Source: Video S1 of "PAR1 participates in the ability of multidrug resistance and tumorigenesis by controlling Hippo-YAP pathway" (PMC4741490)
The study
The authors use human gastric cancer cell lines to test what activating the receptor PAR1 does to cell behaviour, and whether Rho and the Hippo-YAP pathway are involved. MKN45 cells lack PAR1; MKN45/PAR1 cells stably express it.

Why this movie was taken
It is one of a set on cell migration. It films MKN45/PAR1 cells treated with TFLLR-NH2, a selective PAR1 agonist peptide (used at 20 µM). Companion movies add the Rho inhibitor C3 or YAP1 siRNA. Single greyscale panel with no fluorescent marker described; black side bars are padding. The red arrow was added by the authors to point out a location. The methods section describes a pipette-tip scratch in a cell layer and time-lapse recording; that the open area here is such a scratch is likely but not stated. Frame interval, duration and scale are not given.

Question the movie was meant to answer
Do the agonist-treated cells migrate, and if so where and how much?

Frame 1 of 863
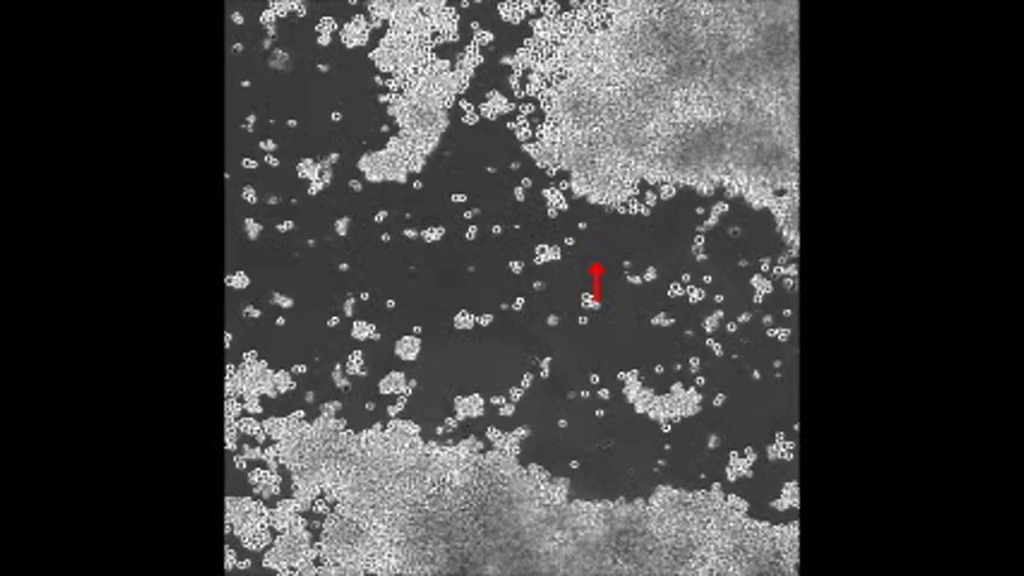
These are human gastric cancer cells, almost certainly MKN45 made to express PAR1, a G protein-coupled receptor: the MKN74 cells filmed in the same set form flat, spread sheets, unlike the round cells here. Thrombin normally cuts PAR1's extracellular end, exposing a tethered ligand that switches the receptor on; TFLLR-NH2 mimics that ligand, so no cleavage is needed. In other cells, PAR1 acts through G12/13 and Rho to inhibit the Hippo kinases LATS1/2, letting YAP enter the nucleus and change transcription (PMC7347637); Rho also drives actomyosin contraction. The experiment asks whether this input makes the cells move into free space; neither Rho nor YAP activity can be seen directly here.

At the start, most cells sit in dense, cohesive masses on either side of a cell-poor area, probably the scratch, although its ragged margins and patchy cover also fit uneven growth or detachment. Within the gap, single cells, pairs and small clusters remain, mostly round and refractile, with no broad lamellipodia resolvable at this magnification. That rounding suggests weak spreading or recent detachment, so some may be loose or dying; cells given C3 or YAP1 siRNA in the companion movies are just as round, so it is no sign of PAR1–Rho contraction. The authors' arrow, which they use to mark where cells often migrated, points across bare substrate toward the edge of one mass. One frame cannot show migration; the test is whether that edge advances, or whether cells leave it individually.

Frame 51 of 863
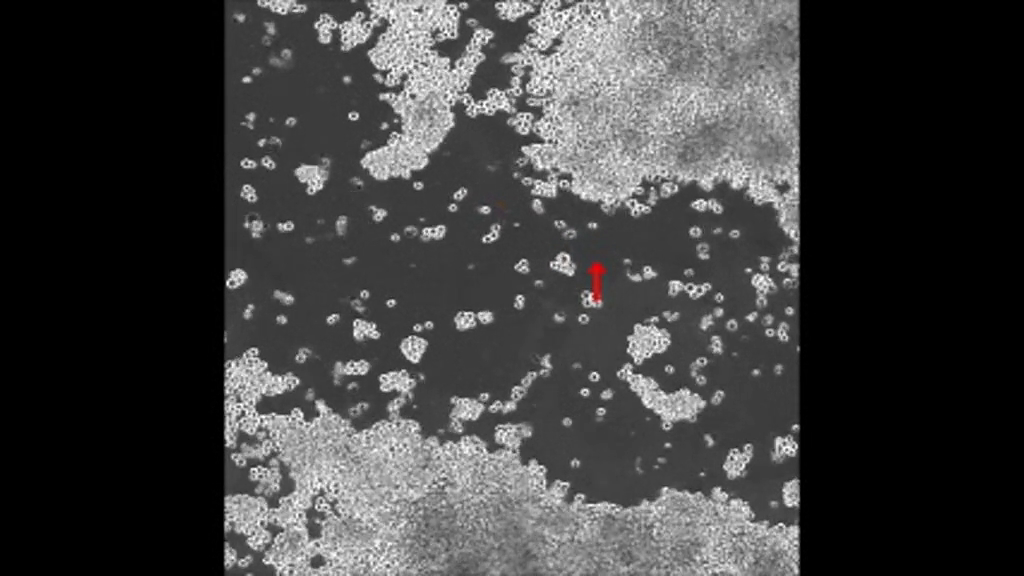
The sheets draw back slightly before anything advances. The smooth stretch of the lower front retreats by about three quarters of a cell diameter and the upper margin away from the lobe also recedes a little; because the two move in opposite directions, this is compaction and not field drift. Only the lobe ahead of the arrow creeps outward, by less than half a cell. The largest change is an arrival from above: a clump of dozens of cells appears below and to the side of the arrow, first as a defocused haze and then as a sharp aggregate that stays put. It was almost certainly floating in the medium and sank to the substrate, perhaps as debris from the scratch. Its arrival adds cells to the gap without migration or division, so gap coverage alone would overstate motility.

Smaller groups also move. The island beside the arrow travels about two cell diameters early in the interval and then stops, while single cells between it and the lobe hardly shift, so flow of the medium does not easily explain it. A loose group at the corner beside the lobe regroups closer to the upper mass, and several islands become more compact. Cell–cell adhesion and cortical actomyosin tension probably round these islands up; Rho activation downstream of PAR1 could contribute, but weak substrate attachment could do the same. Most other cells in the gap remain round and shift only slightly.

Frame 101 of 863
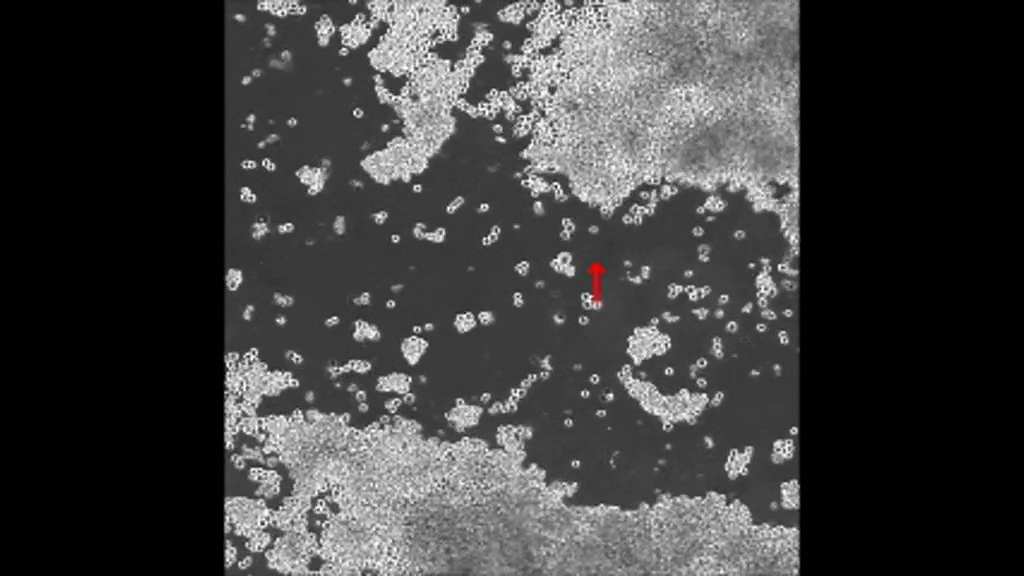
The mass ahead of the arrow moves outward only a little and only locally. Its nearest lobe bulges into the gap by perhaps half a cell diameter and becomes smoother-edged, while the smooth stretch of the opposite front draws back by about the same amount, so the lower sheet is still compacting as the lobe pushes out. The lobe's cells stay packed together, with no leader cells or lamellipodia resolved. This could be early collective crawling, but contraction within the mass or pressure from crowding could also reshape the edge.

Elsewhere, cohesion and tension seem to rearrange the cells more than directed travel does. An opening appears along the flank of the upper strip, leaving a looped chain of cells, and the bridge from that strip to the large mass loosens. Islands near the lower front tighten further. PAR1–Rho contractility would fit this pulling, though weak attachment remains an alternative. The clump that settled earlier holds its place, so it is probably attached, without visibly spreading.

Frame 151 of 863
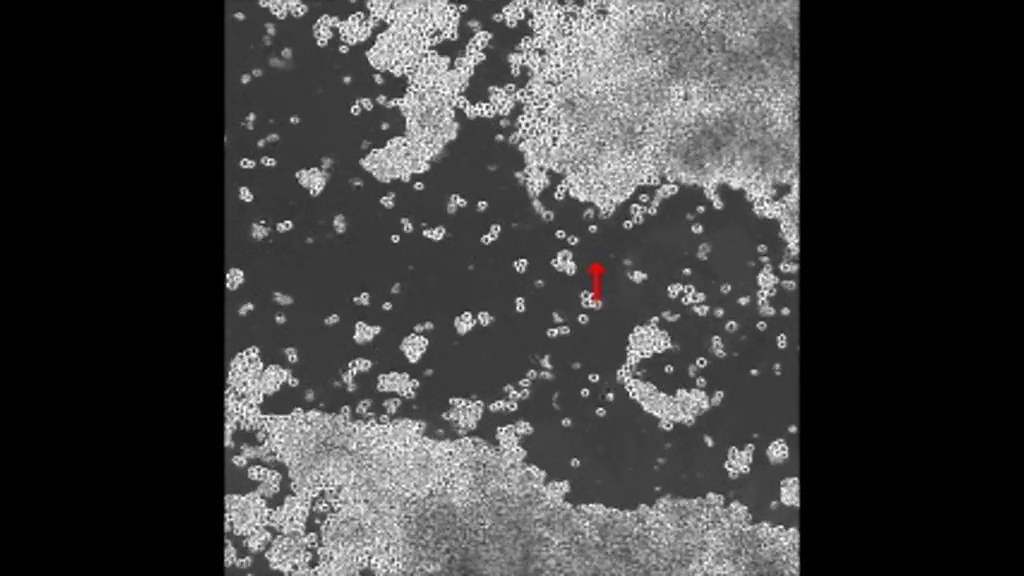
The cells are now making small, local excursions from the upper mass, while the main fronts barely move. Just to the side of the lobe ahead of the arrow, a loose corner group gradually draws out into a tapering string of cells pointing into the gap, and the flank behind it becomes more continuously filled. Since these cells stay linked as they extend, this fits short-range collective crawling, although crowding from behind or loosening could also do it. The lobe itself gains little, so its earlier bulge has not become a sustained advance, and the opposite front stays almost in place.

Cohesion is still remodelling the islands. The settled clump becomes linked to the arc of cells below it, making a C-shaped island, while the loop on the upper strip breaks into short groups. The bridge to the large mass persists, so the loosening I noted earlier did not lead to separation. Such making and breaking of contacts shows active or weakly anchored cells, but not directed gap closure, and without an untreated comparison it cannot be credited to PAR1.

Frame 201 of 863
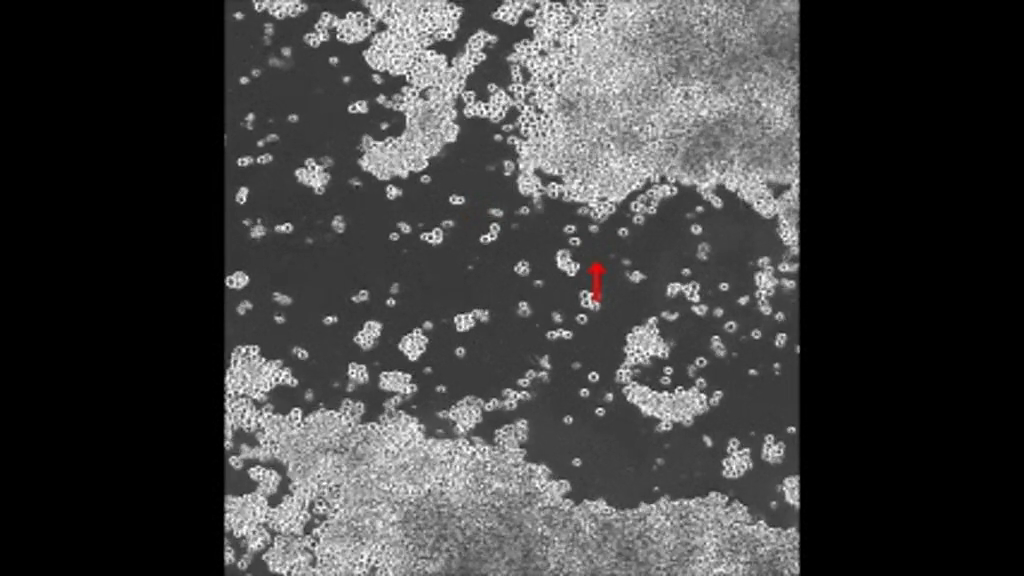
The upper mass does not keep the ground its cells reached: the tapering string at its corner persists at first, then shortens into a compact stub with a few round cells left just beyond it. That weakens my earlier reading of short-range collective crawling. Loose cells being pulled back, or poorly anchored cells detaching, fits better. The mass partly fills the notch between this corner and the lobe ahead of the arrow, so its margin becomes straighter, yet the lobe's tip scarcely advances.

Cell contacts also remain changeable. The C-shaped island thins where the settled clump had joined the arc, while small groups beside the lower front tighten and some come to touch it, adding to its edge without an advance of the sheet. Cortical tension and cell–cell adhesion probably dominate over substrate traction here. PAR1–Rho contractility could contribute, but most gap cells stay round and local, so sustained directed migration is still not evident.

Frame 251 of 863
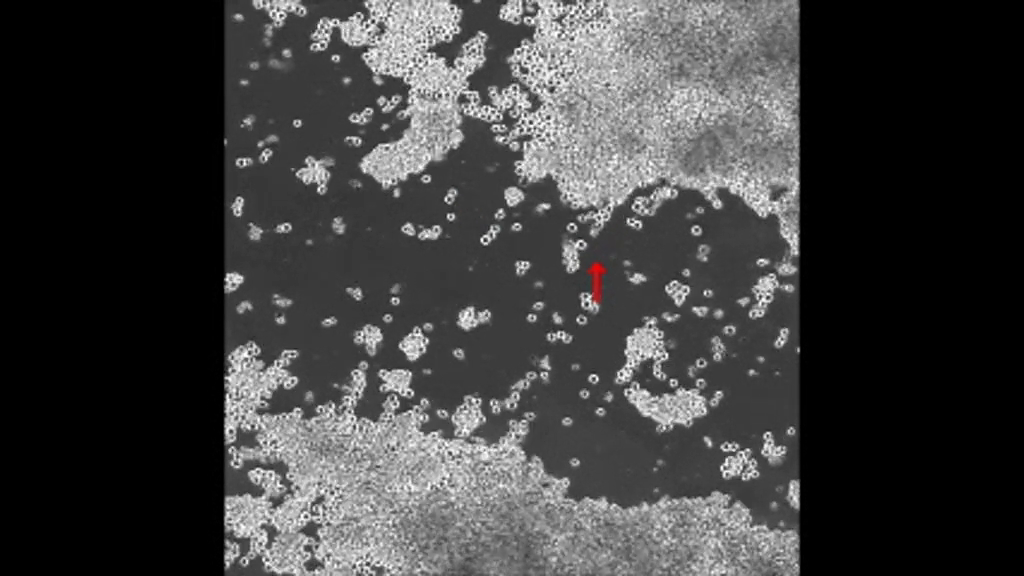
The upper mass now sheds a cohesive group of cells instead of advancing as a sheet. The stub at its corner first gathers into a rounded knot, then separates between one image and the next as a compact ball and comes to rest only about one cell diameter clear of the mass, leaving a smoother corner behind. Strong cell–cell adhesion and cortical tension probably kept the group together while its neck failed. PAR1–Rho contractility could supply that tension, but weak anchorage could also let the group break loose, and no spreading leader cells are resolved.

Near the arrow, two sets of cells approach each other. The bulk of the lobe gains little, but a loose chain of round cells extends from its edge into the gap, while the small island beside the arrow lengthens toward the lobe, taking up single cells on that side. The upper strip becomes denser and smoother along its flank, consistent with continued compaction, and a projection on the lower front loosens into a few cells. Cells are being exchanged and rearranged locally, but neither main front shows sustained migration.

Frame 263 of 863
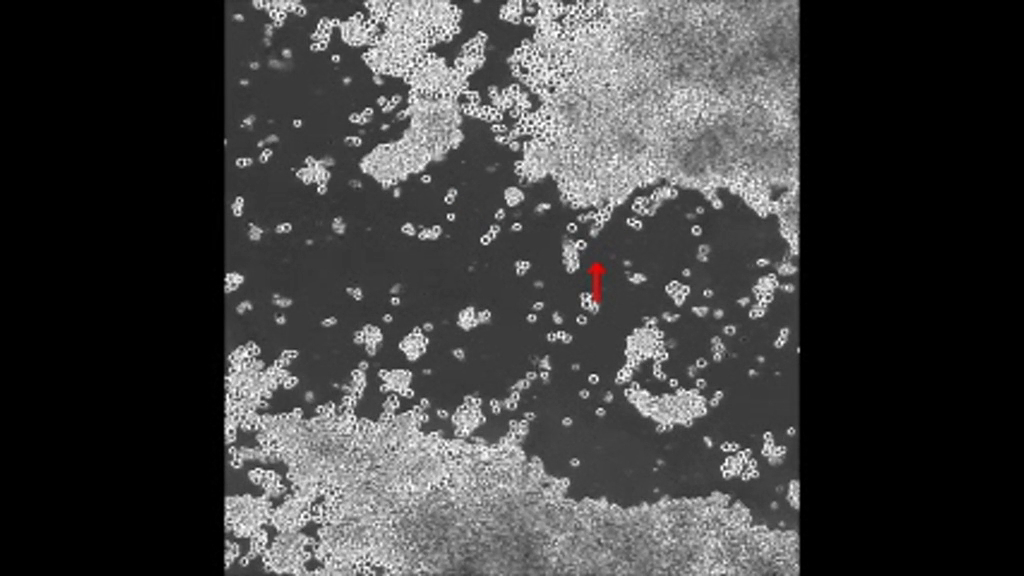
Nothing can be learned about the cells from this interval, because the recording holds each image for about a dozen frames and no new image is taken here. The shed ball therefore lies where it did simply because it is seen twice at the same moment; this is not evidence that it has settled, anchored or stopped. Likewise, the unchanged fronts and round cells say nothing about whether PAR1-driven motility continues.

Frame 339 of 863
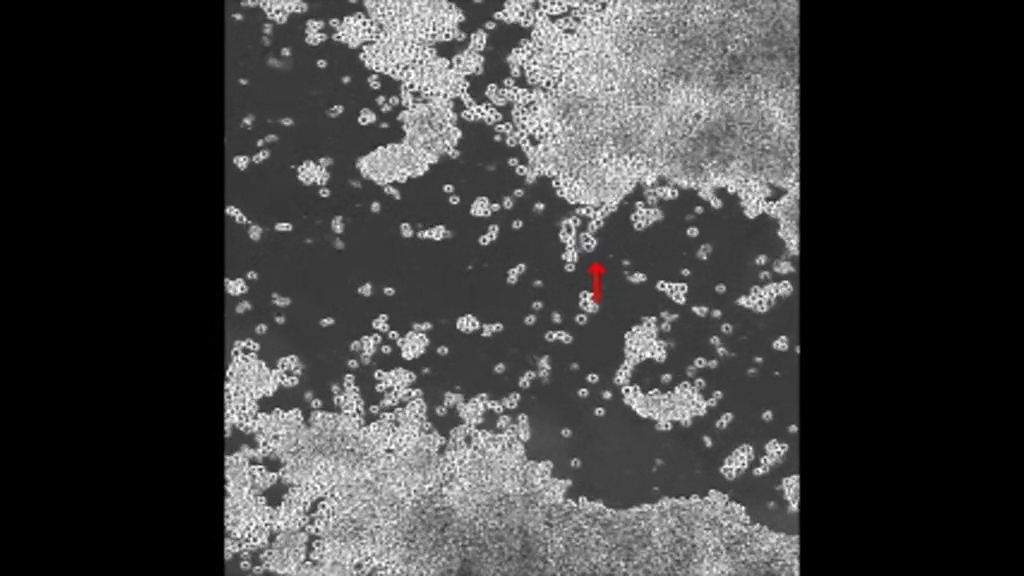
The lower mass now gains ground, mostly by joining neighbouring cells to itself. Early in the interval its edge sends out short columns of round cells while two islands just beyond it break their compact outlines, and the cells meet to form bridges that largely persist. Behind this edge, clefts within the mass also narrow or fill. Cells therefore move outward from the sheet and from the islands, probably by short-range crawling stabilised by cell–cell adhesion, although crowding and division could add to it. The advance is patchy: the smoother stretch of this front hardly moves.

Ahead of the arrow, the chain from the lobe and the lengthened island meet, making a ragged tether into the gap, so much of this projection is a captured island and not outgrowth of the lobe, which itself barely gains. The shed ball travels on, gradually crossing a little over three cell diameters of the gap and leaving a few round cells in its wake, while neighbouring groups stay put. Its separation was therefore the start of continued travel; crawling as a group or slow slipping of a poorly anchored one would both fit. PAR1–Rho signalling could support this motility, but this movie alone cannot show that.

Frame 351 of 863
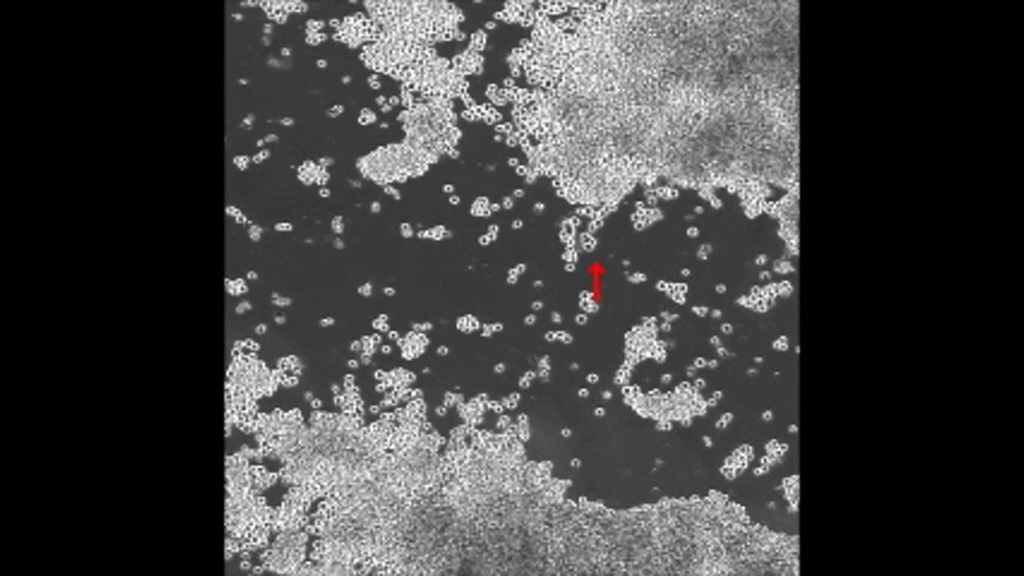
This interval shows the cells at the same moment as before, because the recording is still holding one image. The ragged tether, the new bridges at the lower front and the shed ball appear unchanged for that reason alone, so their persistence cannot be read as stable adhesion, nor the ball's position as a pause in its travel. The interval adds nothing for or against PAR1-driven motility or a role for Rho.

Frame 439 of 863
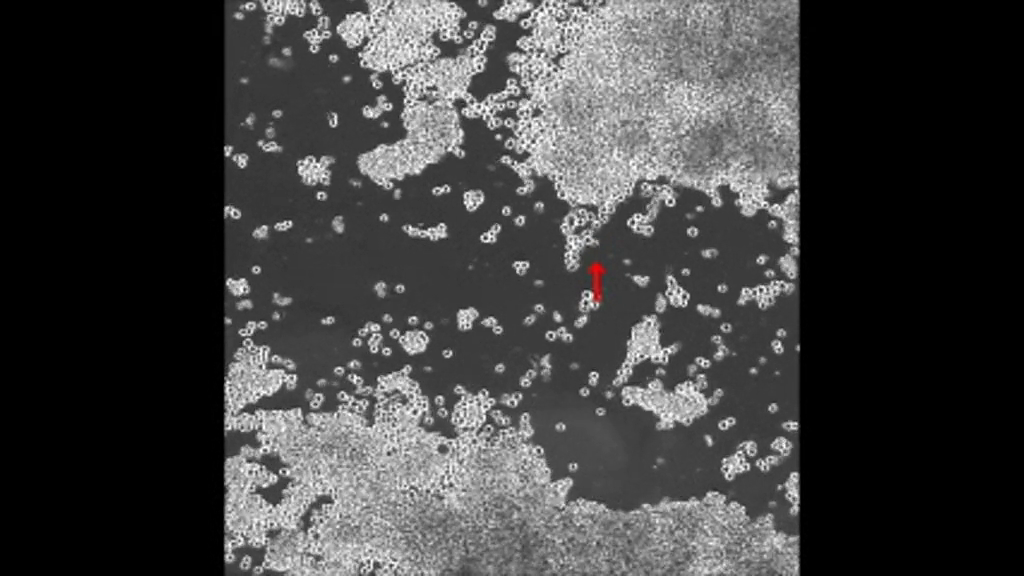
The cells are now loosening from one another in several places, so motility appears more as local scattering than as sheet advance. At the lower front, a column that had reached into the gap breaks into separate round cells, and a loose group farther out spreads into singles. This happens mainly in the first half of the interval, and the scattered cells then stay nearby. An adjacent island remains joined to the sheet. My earlier reading of a lasting gain was therefore too general: only some bridges hold.

Islands opposite the lower front's smooth stretch also fragment, and the C-shaped island thins to a fine strand and nearly parts. Near the arrow, cells instead tighten into a more continuous tether beneath the lobe, and a neighbouring island lengthens to meet the upper mass.

Cell–cell contacts are probably turning over as weakly spread cells pull and crawl briefly. In endothelium, PAR1–Rho signalling loosens junctions, but weak adhesion alone could explain this. Both main fronts remain largely in place.

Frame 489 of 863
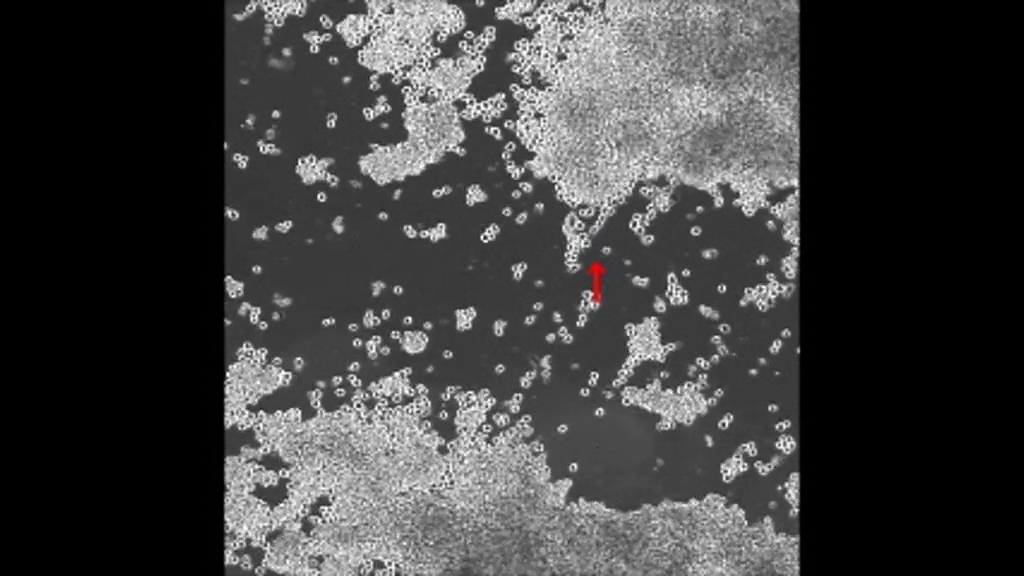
The upper mass is shedding cells along its gap-facing flank, which extends the local scattering seen before without producing a sheet advance. The loose corner beside the lobe draws away into a broken chain of round cells, leaving a smoother margin behind, while the bridge to the upper strip gathers into a clump on the strip's side and largely loses contact with the mass. Both changes are well under way by mid-interval and then persist.

Ahead of the arrow, a cell leaves the tether and stops a short distance away; the tether then parts into a thicker strand and a thin file of cells. The tightening I described there was therefore temporary. At the lower front, some outlying cells instead pack back against the sheet.

Probably cells in cohesive groups pull together while weaker contacts fail. PAR1–Rho contractility would fit, but so would poor anchorage. The detached cells stay round and travel only short distances, so dispersal here is real but limited.

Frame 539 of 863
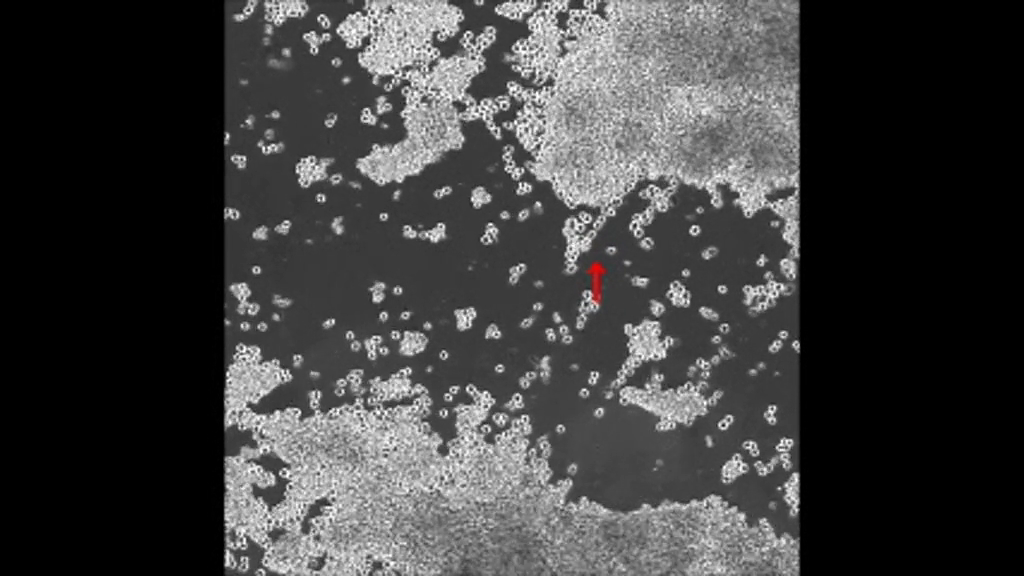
Small groups in the gap now make most of the moves, exchanging neighbours rather than carrying either sheet forward. Opposite the lower front, a few round cells hold their place for much of the interval, then travel about three cell diameters in its later part and join another small cluster, while nearby singles barely shift. Field drift or uniform medium flow therefore does not explain it. The cells may be crawling briefly in contact with each other, though a poorly anchored group could also slip. PAR1–Rho contractility could help detach or pull such cells, but this movie cannot test that.

Along the strip-facing flank of the upper mass, openings widen between cell clusters, so loosening continues there. A thin file of cells still links the region between mass and strip. Near the arrow, the thick strand and thin file stay close together, and the cell that left them shifts only slightly. The lobe and the lower front's smooth stretch hold their positions, so motility remains local and intermittent, without sustained gap closure.

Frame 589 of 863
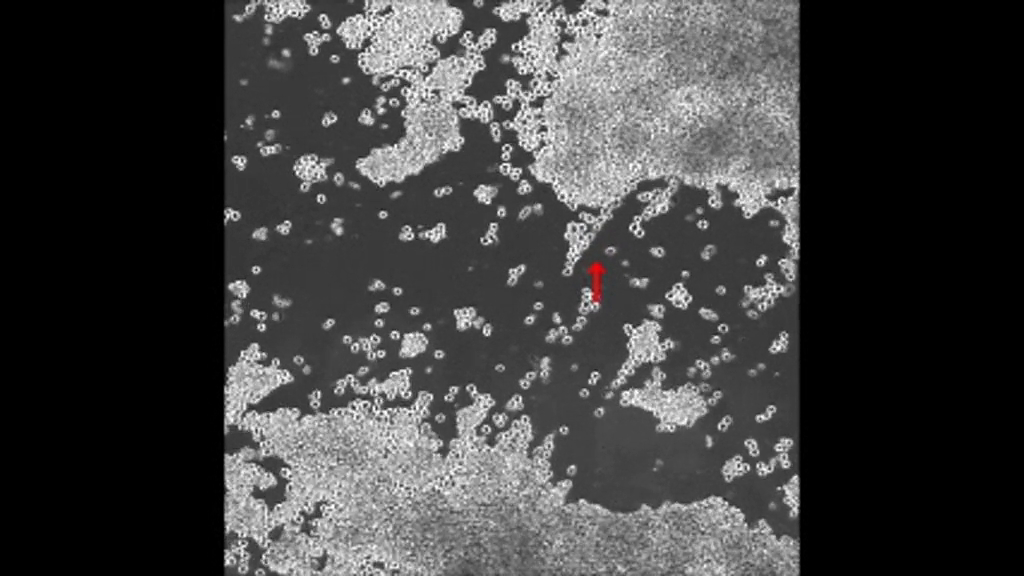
The lower mass is knitting its ragged edge together, again by exchanging cells with its neighbours. Cells from one end of a flat island just outside this edge join the sheet, forming a short projection, while the rest of the island draws into a compact, more separate wedge. Inside the mass, round cells enter and bridge a narrow cleft from early in the interval, and this persists. Short-range crawling held by cell–cell adhesion probably explains both, though division or crowding could help fill the cleft.

Ahead of the arrow, the thick strand and thin file draw together into a tapering wedge of cells pointing into the gap, so their parting was not lasting. Its tip gains only about half a cell diameter, and the lobe behind it stays put. Pulling along the file by actomyosin, possibly through PAR1–Rho, would fit this straightening, but so would passive cohesion.

Elsewhere a small group in the gap splits into singles, and the smooth stretch of the lower front remains fixed. Motility is still local, with no sustained closure.

